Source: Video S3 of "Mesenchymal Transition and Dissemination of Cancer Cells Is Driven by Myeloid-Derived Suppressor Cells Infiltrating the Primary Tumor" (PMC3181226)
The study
The authors use RETAAD mice, which develop melanoma spontaneously, to ask what granulocytic myeloid-derived suppressor cells (PMN-MDSC, a type of immune cell) do to cancer cells. Part of the work is done in culture with NBT-II, a bladder carcinoma line used as a reporter because it is known to undergo epithelial-mesenchymal transition in response to several stimuli.

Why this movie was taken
It is the co-culture condition of a set of three; the other two show NBT-II cells without stimulation (Video S1) and with EGF, 100 ng/ml (Video S2). NBT-II cells were seeded sparsely and grown into colonies for 4 days, then PMN-MDSC purified from blood and spleen of 12-week-old tumour-bearing mice were added (1×10^4 cells per well). Single panel, transmitted-light DIC, greyscale, no fluorescent marker shown. The movie covers 22 h in 264 frames (about 5 min per frame, inferred). No clock or scale bar is visible; the delay between adding PMN-MDSC and the first frame is not stated.

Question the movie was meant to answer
How do NBT-II cells look and move over time when PMN-MDSC are present, compared with the other two conditions?

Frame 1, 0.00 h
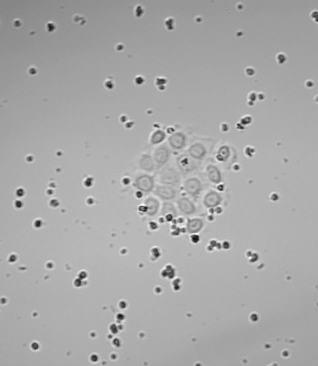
NBT-II carcinoma cells grow as epithelial islands, held together by cadherin-based junctions that restrain the movement of individual cells. In earlier work, growth factors such as EGF drove them through an epithelial-mesenchymal transition (EMT): junctions come apart, cells spread and become front-rear polarised, and the island scatters. PMN-MDSC are immature, neutrophil-like cells best known for suppressing T cells. With no T cells described in this culture, the experiment asks whether they act on the carcinoma cells directly, through secreted factors or contact, and whether any response resembles that to EGF.

At the start the colony is still cohesive and epithelial: about 17 cells lie packed side by side, their rounded nuclear regions evenly spaced. Those in the middle look flatter and fainter than several at the rim, and a thin lamella reaches past the upper edge, so the border is already spread over the substrate. No cell has clearly detached. The small, dense, round cells are most likely the PMN-MDSC, scattered singly and in clumps, with several touching the rim, especially along the lower side. A dark, lobed body within the colony could be a PMN-MDSC lying on top or condensed mitotic chromosomes. Because the time since addition is unknown, this is not strictly an unexposed baseline.

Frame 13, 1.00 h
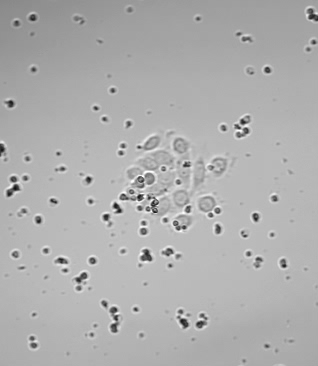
The carcinoma island is beginning to loosen at its edge while PMN-MDSC gather on it, and a cell beneath one of them divides. On the right, rim cells draw apart and one stretches into a spindle, though faint lamellae still bridge some gaps, so this is partial loosening, not scattering. Weakened adhesion combined with protrusion and contractile pulling probably drives it. One hour is short for a transcriptional EMT but ample for Rac- or Src-type signalling to remodel actin and junctions; unstimulated islands may fluctuate similarly.

PMN-MDSC crowd onto the lower-left margin, and several now overlie carcinoma cells. Attraction by tumour-cell chemokines is plausible, but adhesive trapping of wandering cells could do the same. Beneath one such contact, a carcinoma cell rounds up from about 0.5 h, is notched by 0.92 h and is two smaller cells side by side at 1.00 h, one still under its PMN-MDSC. The cell cycle is therefore running, and a touching PMN-MDSC does not block mitosis.

The dark lobed body persists over a still-flat cell, making mitosis there less likely than an attached or engulfed PMN-MDSC.

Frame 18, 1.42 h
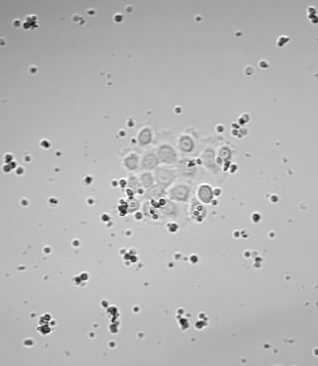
The carcinoma island is spreading and rearranging rather than breaking up. The spindle cell on the right shortens and broadens and draws near its outer neighbour, while thin lamellae now cover much of the space between these cells. The loosening noted at 1.00 h was therefore at least partly reversible, as expected if Rac-driven protrusion and actomyosin contraction are remodelling junctions that have not been dismantled. Whether PMN-MDSC cause this cannot be told from this movie alone.

The two daughters beneath the immune contact flatten as a neighbouring pair by about 1.25 h, so they regain substrate adhesion within about 20 min of dividing. Meanwhile the lower-right rim cell becomes rounder and sharply outlined from about 1.34 h; it may be entering mitosis or losing adhesion, with no chromosomes resolved to decide.

PMN-MDSC remain concentrated along the lower-left margin, and a few more reach the right rim. The lowest rim cell shifts rightward with several still attached, so contact does not prevent movement and probably involves real adhesion.

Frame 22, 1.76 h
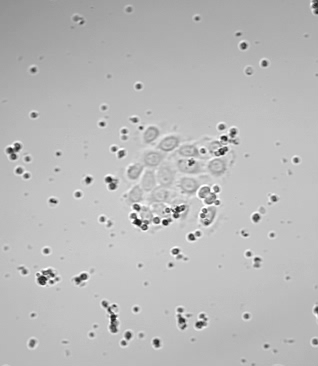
A second carcinoma cell, at the lower-right rim, completes division while PMN-MDSC cling to it, so contact again does not block mitosis. The rounding noted at 1.42 h was mitotic entry, not loss of adhesion. A diagonal band, most likely the metaphase plate, spans the cell from 1.51 to 1.67 h, and by 1.76 h two daughters lie on either side of that plane. Anaphase and furrow ingression, normally driven by spindle forces and an actomyosin ring, therefore fit within about 5 min. Two divisions say nothing about whether PMN-MDSC change proliferation.

Around it, the island keeps rearranging without scattering. The former spindle cell slides down the right rim and rounds out again, while the lowest right cell narrows with its PMN-MDSC still attached, perhaps by retraction. PMN-MDSC regroup along the lower margin, and more settle on the upper-right rim, which fits motile cells being captured or attracted.

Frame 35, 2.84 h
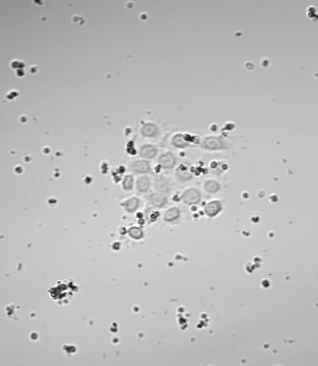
The island keeps loosening at its rim while its core stays together, and one carcinoma cell is now pulling away. The lower-left rim cell, touched by PMN-MDSC since about 2.3 h, moves outward and by 2.84 h sits beyond the margin, compact and sharply outlined, perhaps because its junctions yielded as it retracted. A thin tether could still join it. On the right, nuclei stand farther apart, so cells there are probably spreading or moving over the substrate. A fan-like lamella extends from the lower edge by 2.09 h and is much reduced by 2.84 h, so protrusion is still reversible.

The two daughters elongate and flatten by about 2.1 h, so adhesion recovers promptly after division.

PMN-MDSC thin out along the lower margin and accumulate on the left rim, so many contacts are short-lived. A large clump shifts far as a unit within minutes, suggesting that drift also delivers these cells; this weakens the motility-based reading at 1.76 h.

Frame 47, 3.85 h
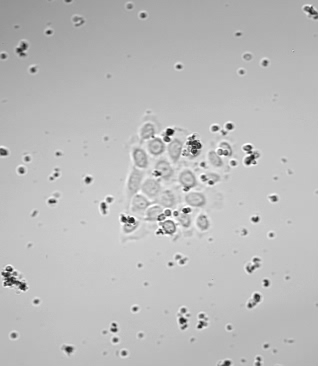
The carcinoma island is now moving as a connected sheet: rim cells circulate counterclockwise, with left-side cells moving down, bottom cells right, right-side cells up and top cells left early on. Such coordinated turning probably needs junctions that transmit traction between neighbours, so adhesion is remodelled rather than lost. The lower-left cell that seemed to be pulling away at 2.84 h stays compact but is carried along the lower margin and sits against its neighbours by 3.85 h; calling it a departure was premature. A broad lamella with a smooth edge spreads along the left side from about 3.5 h, consistent with renewed Rac-driven protrusion.

The lower-right cell rounds up by 3.01 h, and two daughters are apparent by 3.35 h, flattening and elongating by 3.51 h, another division beside attached PMN-MDSC.

PMN-MDSC travel with the cells they touch, and a clump enlarges on the upper right, so adhesion and transport by carcinoma cells explain part of their redistribution.

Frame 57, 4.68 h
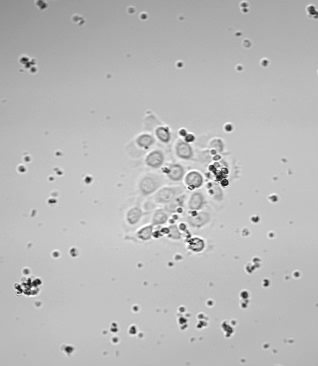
The island now behaves less like a turning sheet and more like neighbours exchanging places, so the coordinated circulation noted at 3.85 h did not persist along the lower margin. There, the compact carcinoma cell carrying PMN-MDSC slides right and outward, while the lower-right rim cell moves left past it between about 4.1 and 4.5 h. Such passing requires junctions to be broken and remade quickly, probably through Rac-driven protrusion and local contraction, yet the colony stays together. By 4.68 h the PMN-MDSC-bearing cell bulges from the margin, rounded and sharply outlined, and a lower-left neighbour ends in a thin pointed process. Retraction and traction are likely, but neither shape establishes EMT.

A carcinoma cell toward the right side rounds up from about 4.4 h, possibly entering mitosis; no division is visible yet.

PMN-MDSC arriving from outside join the upper-right clump by about 4.3 h, and it then strings out along the right rim. Drift, adhesion and carriage by moving carcinoma cells could explain this without chemotaxis.

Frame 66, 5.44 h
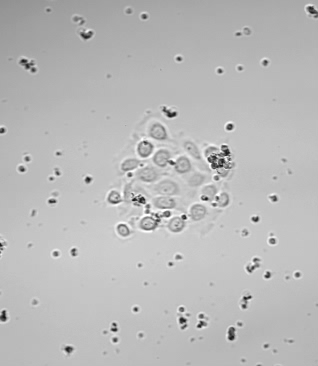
The carcinoma island is still dividing and rearranging without scattering, and one more cell completes mitosis. The round cell toward the right side, noted at 4.68 h, has become two daughters by 4.94 h; they separate and flatten by about 5.2 h, again with PMN-MDSC close by.

Cells now move in opposed streams. Upper cells shift left and some move down the left rim, while lower rim cells slide left and then up, so cells converge on the left side rather than rotating together. The PMN-MDSC-bearing cell that bulged outward is swept back into the lower margin, so that shape was not a departure. Local traction between neighbours probably drives this flow. Near the lower left, another cell moves outward and sits compact and rather isolated by 5.44 h; retraction or early detachment are both possible.

PMN-MDSC on the lower rim split and travel with different carcinoma cells, supporting carriage by adhesion. The large clump outside the island leaves the field within minutes, more like drift than crawling.

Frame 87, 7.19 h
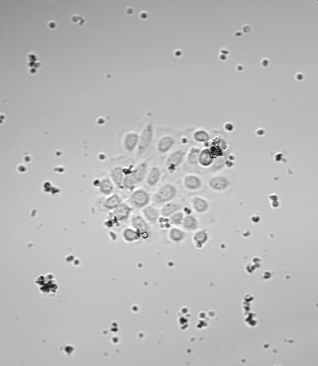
A burst of division is enlarging the carcinoma island, from about 20 visible cells to the high twenties. Cells round up between 5.44 and 6.86 h, and at least seven pinch into pairs: two neighbours at the upper left by 6.11 h, two interior cells by 6.27 h, and single cells at the lower right (6.44 h), at the top (6.52 h) and low in the island with PMN-MDSC attached (7.03 h). Colony mates of common origin may still be partly in phase, which could explain this without stimulation by PMN-MDSC.

New daughters reflatten and the island widens, with cells at the upper left, probably including the top cell's daughters, stretching into parallel spindles at 6.86 h. Most broaden again by 7.19 h, so the elongation looks like transient traction rather than established EMT. A lower-rim cell moves outward, stands clear of the island from about 6.78 to 7.03 h, gains a PMN-MDSC at its outer end and is back at the margin by about 7.2 h; detachment is possible but reverses within half an hour. The lower-left cell noted at 5.44 h spreads beside a neighbour by 5.69 h, making detachment there unlikely.

PMN-MDSC on the lower rim string out, then regroup at the lower left. The upper-right clump stays attached, consistent with lasting adhesion.

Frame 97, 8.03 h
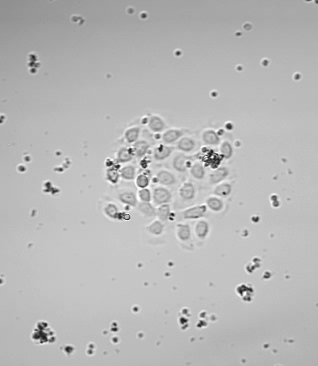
Carcinoma cells keep dividing under direct PMN-MDSC contact while the island, now close to 30 visible cells, rearranges without scattering. The round cell beneath the upper-right clump has split into paired daughters by 7.44 h. A larger cell left of centre becomes sharply outlined, rounds by 7.78 h and has two daughters by 7.86 h, still paired at 8.03 h.

Left-rim cells, with their attached PMN-MDSC, move up while top-rim cells shift right. This local flow runs opposite to the circulation at 3.85 h, so the cells probably follow changing traction between neighbours rather than a fixed external cue. Rim cells come to lie outside the upper-right clump, as if the margin spreads past it; contact is not stripping cells away.

Outside the island, a PMN-MDSC chain rounds into a compact ball, probably through mutual adhesion. Another large clump wanders out and partly back while nearby single cells stay put, so uniform drift is not enough; loose attachment or collective crawling could explain it.

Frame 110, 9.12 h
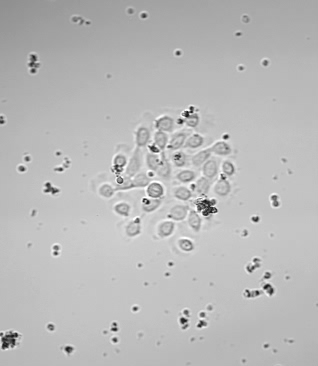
The carcinoma island now turns clockwise as a connected sheet, at about 35° per hour, so the local flow noted at 8.03 h has become island-wide, opposite in direction to and about twice as fast as the turn at 3.85 h. PMN-MDSC on the left rim ride over the top to the upper right, the large clump moves down the right side, and the lower-left PMN-MDSC-bearing cell climbs the left side. Most immune cells outside stay put, so the carcinoma cells are doing the moving. The top PMN-MDSC travel through a larger angle than the others, so neighbours slip as they pull; junctions probably transmit traction while being remodelled.

By 9.12 h the left side loosens: cells there stretch, and an outermost cell is tethered inward by a long, thin process. This could be early detachment, but similar shapes have reversed before. An interior cell rounds up from about 8.8 h and shows a band across its middle at 9.03 h, most likely the metaphase plate, so it is in mitosis though not yet divided.

Outside, the compacted PMN-MDSC ball partly unravels into a chain, so its cohesion is reversible.

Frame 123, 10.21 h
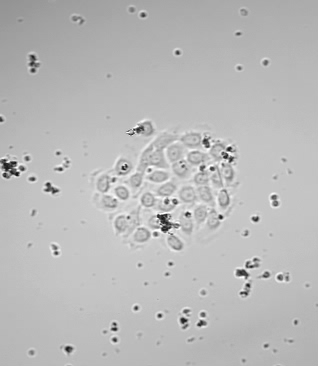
The carcinoma island keeps turning clockwise while a rim cell carrying PMN-MDSC peels off its upper left edge. This cell climbs the left side, swings outward by 9.70 h and stands clear of the margin by 10.04 to 10.21 h, its PMN-MDSC still attached and no bridge to the island visible. Its traction probably outpulled weakened junctions as the sheet turned beneath it. A lower-rim cell also stood clear near 6.9 h and came back, so a single departure is not scattering, and many contacted neighbours stay.

The large attached clump travels along the underside from right to left, consistent with carriage by the turning sheet. The tethered left cell is back among neighbours by 9.45 h, so that was not detachment. The round interior cell divides by 9.29 h and its daughters soon flatten. Upper-left cells flatten into a smooth-edged arc by 10.21 h, suggesting tension shared through intact junctions.

Outside, a large clump, probably a single one, jumps far within about 10 min while nearby cells stay put, more like loose rolling than crawling.

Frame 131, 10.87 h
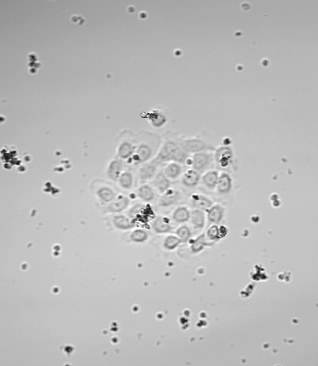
The island keeps turning clockwise, and the carcinoma cell that peeled off at 10.21 h returns to its upper-left margin, touching or nearly touching it around 10.46 to 10.54 h. It then moves away, spreading a lamella at 10.62 h and standing clear of the island by 10.87 h with its PMN-MDSC still attached. Detachment is therefore not a single step. This cell can probably no longer form junctions strong enough to hold it, but its neighbours do not follow.

An attached PMN-MDSC clump and the cell beneath it travel down the right side, through a larger angle than the big clump lower in the island, so the sheet shears as junctions slip. Cells climbing the left side fill the upper-left notch and extend broad lamellae, consistent with Rac-driven protrusion, while a lower-right cell narrows between its neighbours.

A dark body among the interior cells lengthens and reorients, probably a PMN-MDSC crawling or being squeezed. Outside, separate PMN-MDSC merge into a compact clump.

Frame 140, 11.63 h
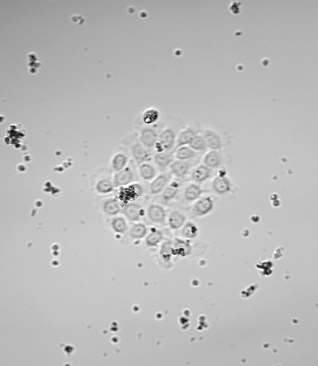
The carcinoma island keeps turning clockwise, now more nearly as one sheet. The large PMN-MDSC clump climbing the left side, the upper-left pair and the cell moving along the underside with its clump all cover very roughly a tenth of a turn. Such similar angles suggest that junctions are transmitting traction with less slip than at 10.87 h, though the right rim seems to lag.

The PMN-MDSC clump on the upper-right rim lifts away. It sits at the outer edge at 11.21 h and off the island by 11.38 h, and it is probably the clump that appears far above by 11.54 h. The carcinoma cell beneath stays in the sheet, so this contact gave way before the cell's junctions did.

The separated carcinoma cell stays outside, its lamella gone, and is compact, round and strongly refractile by 11.63 h, with PMN-MDSC over it. Mitotic rounding, lost substrate adhesion or injury could explain this. Its neighbours still do not follow.

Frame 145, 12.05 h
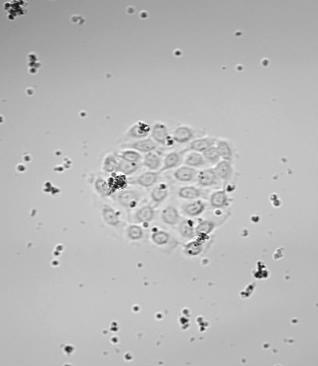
The carcinoma cell that had separated now re-spreads and rejoins the island, PMN-MDSC still attached. Round at 11.63 h, it elongates toward the upper-left margin, shows a flattened body and nucleus by 11.88 h, and lies against its neighbours by 12.05 h. No daughters appear, so the rounding was probably transient retraction rather than mitosis or lethal injury. The inference at 10.87 h that it could no longer form firm junctions now looks too strong, although contact alone does not prove that cadherin junctions have re-formed.

Clockwise turning continues on the left, top and right, but the underside breaks step. The pair sharing a PMN-MDSC clump slides right and up, against the turn, and a gap opens behind it, crossed by a thin process. Opposing traction probably stretches a junction there without severing it.

Outside, a large PMN-MDSC clump travels steadily upward past stationary cells, suggesting loose attachment, though collective crawling remains possible.

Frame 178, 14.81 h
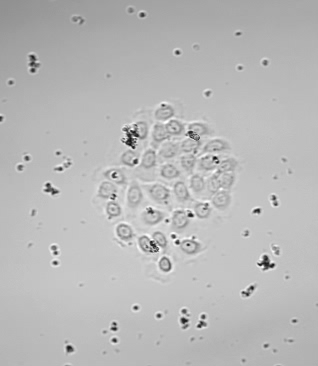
The carcinoma island is loosening further, but its cells still leave and return rather than scatter. The upper-left cell that rejoined at 12.05 h stands outside with its PMN-MDSC by 12.55 h, then is probably the clump-bearing cell back in the top rim at 13.89 h; that rejoining was therefore only temporary. A second cell drops from the lower margin by 13.38 h and lies outside, tapered toward the island, at 13.89 h. None stands clear at 14.39 h, but by 14.81 h a compact cell protrudes there again, with a lamella beyond it. Adhesion probably sits near balance with traction.

The count stays near 30 and no division is evident, yet nuclei stand farther apart, especially at the lower left, so spreading and migration are widening the island. This fits partial weakening of junctions, not established EMT.

The large attached clump first slips slightly down, then climbs from about 13.4 h, so clockwise motion on the left stalled and resumed.

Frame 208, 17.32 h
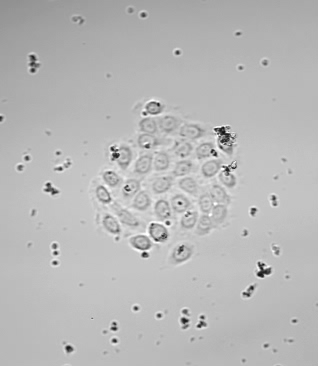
The carcinoma island turns clockwise again, led by its left side and top, but far more slowly than at 8 to 11 h: roughly 10° per hour over the whole sheet, against 35 to 40° then. The large PMN-MDSC clump travels from the upper left over the top to the upper right, through about 70°, and the clump at the lower margin climbs the left side through more than 100°. The faint cells packed on the right move down with the turn only until about 16.3 h, then slip back a little. The sheet therefore shears, and junctions probably slip while still transmitting traction. On the left this movement nearly stops after 16.9 h.

PMN-MDSC stay attached throughout. One clump hangs outside the left rim at 16.06 h, apparently joined by a thin process, then sits against its cell again.

Rim cells still loosen singly. A PMN-MDSC-bearing cell, probably from inside the lower sheet, works outward and stands beyond the lower margin by 17.32 h; the earlier protruding cell there seems to have been reabsorbed. A neighbour is now compact and sharply outlined, from retraction or mitotic entry. The count stays near 30, with no clear division or scattering.

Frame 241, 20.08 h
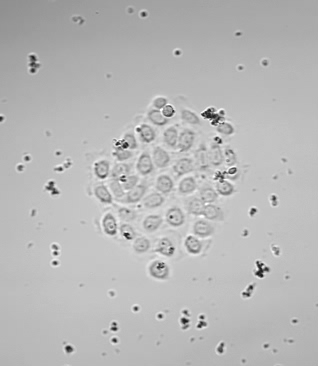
The carcinoma island enters a second wave of division, growing from about 30 to nearly 40 visible cells. The compact cell at the lower margin at 17.32 h is a doublet by 17.73 h, so it was entering mitosis, not retracting. Its neighbour divides by 18.32 h, a right-side cell by 18.49 h, a central cell by 18.65 h, the left-rim cell under a PMN-MDSC clump by 19.16 h, and cells left of centre and at the top by 19.66 and 19.99 h. Close immune contact therefore still permits mitosis; partial cell-cycle synchrony could explain the clustering.

The turn gives way to a shift of the whole island. All its sides move down by roughly one nuclear width until about 18.5 h, then climb back by about 20.1 h, the left side farthest, while PMN-MDSC stuck outside stay put. The cells therefore still move together, probably because traction at opposite edges prevails in turn. Division may disturb that balance, but reversals occurred earlier without such a burst.

The PMN-MDSC-bearing cell that stepped out at 17.32 h lies just beyond the lower margin again at 20.08 h, its immune cell still attached, yet its neighbours stay. Nuclei remain well spaced among thin lamellae, without full scattering.

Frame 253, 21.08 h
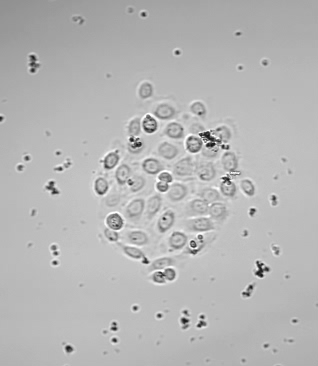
The carcinoma island is still in its second wave of division, now with roughly 40 visible cells. The round cell beyond the lower margin pinches into a doublet by 20.91 h and is two daughters by 21.08 h, so it stood out at least partly because it was entering mitosis. The dark lobed body it has carried for about four hours stays with the daughters, so it is an attached or engulfed PMN-MDSC, and the cell completes mitosis with it. A central cell rounds by 20.75 h and has paired daughters by 21.08 h. An upper-left cell touching a PMN-MDSC rounds and shows two dark bands, probably anaphase; cells at the lower left and beside the large upper-right clump also round up, probably for mitosis.

The rim loosens as well. Two top cells, probably sisters from the division there at 19.99 h, part from about 20.6 h, and one stands clear by 21.08 h without visible PMN-MDSC, so persistent contact is not needed for outward movement. Along the underside, a PMN-MDSC-bearing cell slips right past its neighbour. Junctions are yielding locally, without general scattering.

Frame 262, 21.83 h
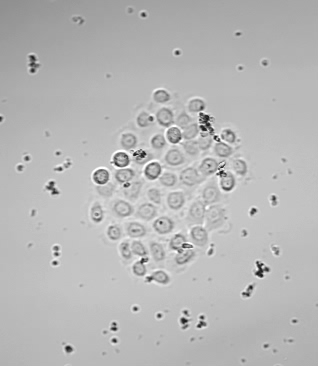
The second division wave carries through, taking the carcinoma island to about 44 visible cells. The three mitoses suspected at 21.08 h are confirmed: the upper-left and lower-left cells are doublets by 21.25 h, and the round cell against the upper-right PMN-MDSC clump becomes two daughters between 21.25 and 21.33 h. Most daughters flatten within about 10 to 20 min, so adhesion recovers quickly even beside PMN-MDSC. A cell next to that clump and two on the left rim, one touching PMN-MDSC, then round up, probably for further mitoses.

The sheet no longer turns. The right side and its PMN-MDSC edge upward, but the left side does not move the opposite way, so cells now shift locally rather than circulate. The separated top cell moves back toward the margin, and the lower daughters part with a PMN-MDSC between them but stay close to it, so outward movement remains reversible. As the movie nears its end, the cells are spread, motile and loosely cohesive, without full scattering. Whether PMN-MDSC cause this requires the unstimulated and EGF movies.

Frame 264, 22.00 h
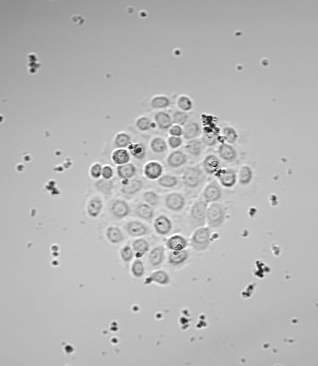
The carcinoma island ends the movie still dividing, spread and loosely cohesive. The round cell to the left of the upper-right PMN-MDSC clump is two daughters by 21.92 h, while the outer left-rim cell pinches at 21.92 h and has separated into two by 22.00 h. Its neighbour against a PMN-MDSC clump and a cell left of centre stay round, probably in mitosis. Visible cells rise from about 17 to about 47 over the movie, so PMN-MDSC do not stop proliferation.

The separated top cell keeps returning toward the margin, and the other top cell slides toward it, while a lower-right lamella retracts within minutes; adhesion and protrusion remain reversible.

Two elongated PMN-MDSC at the lower right become compact by 21.92 h; at 22.00 h one lies over a carcinoma cell and the other just outside the margin. Such rapid shape change suggests live, crawling cells, so carriage and drift alone do not explain their positions.

The colony shows loosening and motility, but not complete scattering or proof of EMT.

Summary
NBT-II carcinoma cells balance junctional adhesion against the traction and protrusion that pull neighbours apart. At 0 h about 17 cells form an island with PMN-MDSC at its rim. The rim begins to loosen by 1 h, but cells that leave usually come back: one stands clear at 6.8 to 7.0 h and returns, and another leaves at 10.0 h, rejoins by 12.05 h and is outside again by 12.55 h. The cells move while still connected. The sheet turns counterclockwise around 3.85 h, then clockwise at 35 to 40° per hour from about 8 to 11.5 h, with slower spells until about 16.5 h, and between 17.5 and 20 h the whole island shifts down and back. Neighbours slip during turns, so junctions probably transmit force while being remodelled. Divisions begin at 0.92 h beneath a PMN-MDSC, cluster at about 5.7 to 8 h and 17.7 to 22 h, and take the island to about 47 cells. PMN-MDSC clumps ride on carcinoma cells for hours, some through mitosis. By 22 h the island is wider but has not scattered.

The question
This movie answers the question partly. With PMN-MDSC, NBT-II cells stretch, extend lamellae, exchange neighbours, turn collectively (3.85 and 9.12 h) and leave the rim singly, mostly reversibly (6.8 to 7.0 and 10.2 to 12.05 h). Nuclear spacing hardly changes from 0 to 22 h, so growth explains most of the widening. Against Videos S1 and S2, the colony lies between. Unstimulated cells stay packed with visible shared borders, their colony never turns faster than about 10° per hour for long, and their nuclei sit somewhat closer at a similar cell number (about 50 cells at 7.4 h against 47 here at 22 h). EGF-treated cells turn steadily from about 3 h, at about 15 to 55° per hour, spread a little wider, and several stay outside for hours, though they too do not scatter completely. An unstimulated rim cell also steps out and returns, so single departures are not specific. The PMN-MDSC colony thus resembles a partial EGF response. With one colony per condition and a larger unstimulated colony at the start (about 32 cells), cause is not settled, and shape alone cannot establish EMT without junctional or mesenchymal markers.

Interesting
First, the island turns as a sheet and reverses direction. EGF-treated cells also turn, but unstimulated ones barely do, so turning may report raised motility with junctions retained. In another line, freely growing T84 clusters rotate spontaneously [PMC9943890], so PMN-MDSC need not be the trigger, and the larger unstimulated colony may turn less for its size. I am confident of the motion, less so of the mechanism. Nuclear tracking in size-matched colonies with traction microscopy, with and without E-cadherin blockade or Rac inhibition, would test it.

Second, PMN-MDSC clumps stay on carcinoma cells for hours and are carried by them, while many outside hardly move. One stays on a rim cell from about 16.5 h through its division at 20.9 h. This could sustain local signalling, but one top cell moves outward without visible PMN-MDSC (21.08 h), so contact need not be required. I am confident of carriage, but unsure of its effect. Labelled live PMN-MDSC, integrin blockade, and transwell or conditioned-medium cultures would separate contact from secreted factors.

Third, divisions come in two waves roughly 12 to 14 h apart. Shared ancestry could keep cells partly in phase. A mitogenic effect of PMN-MDSC has no support here, since the unstimulated colony also grows fast, from about 32 to 50 cells in 7.4 h, against 17 to about 30 in 8 h. I am moderately confident of the clustering in this single colony; FUCCI reporters and lineage tracking with and without PMN-MDSC would decide.

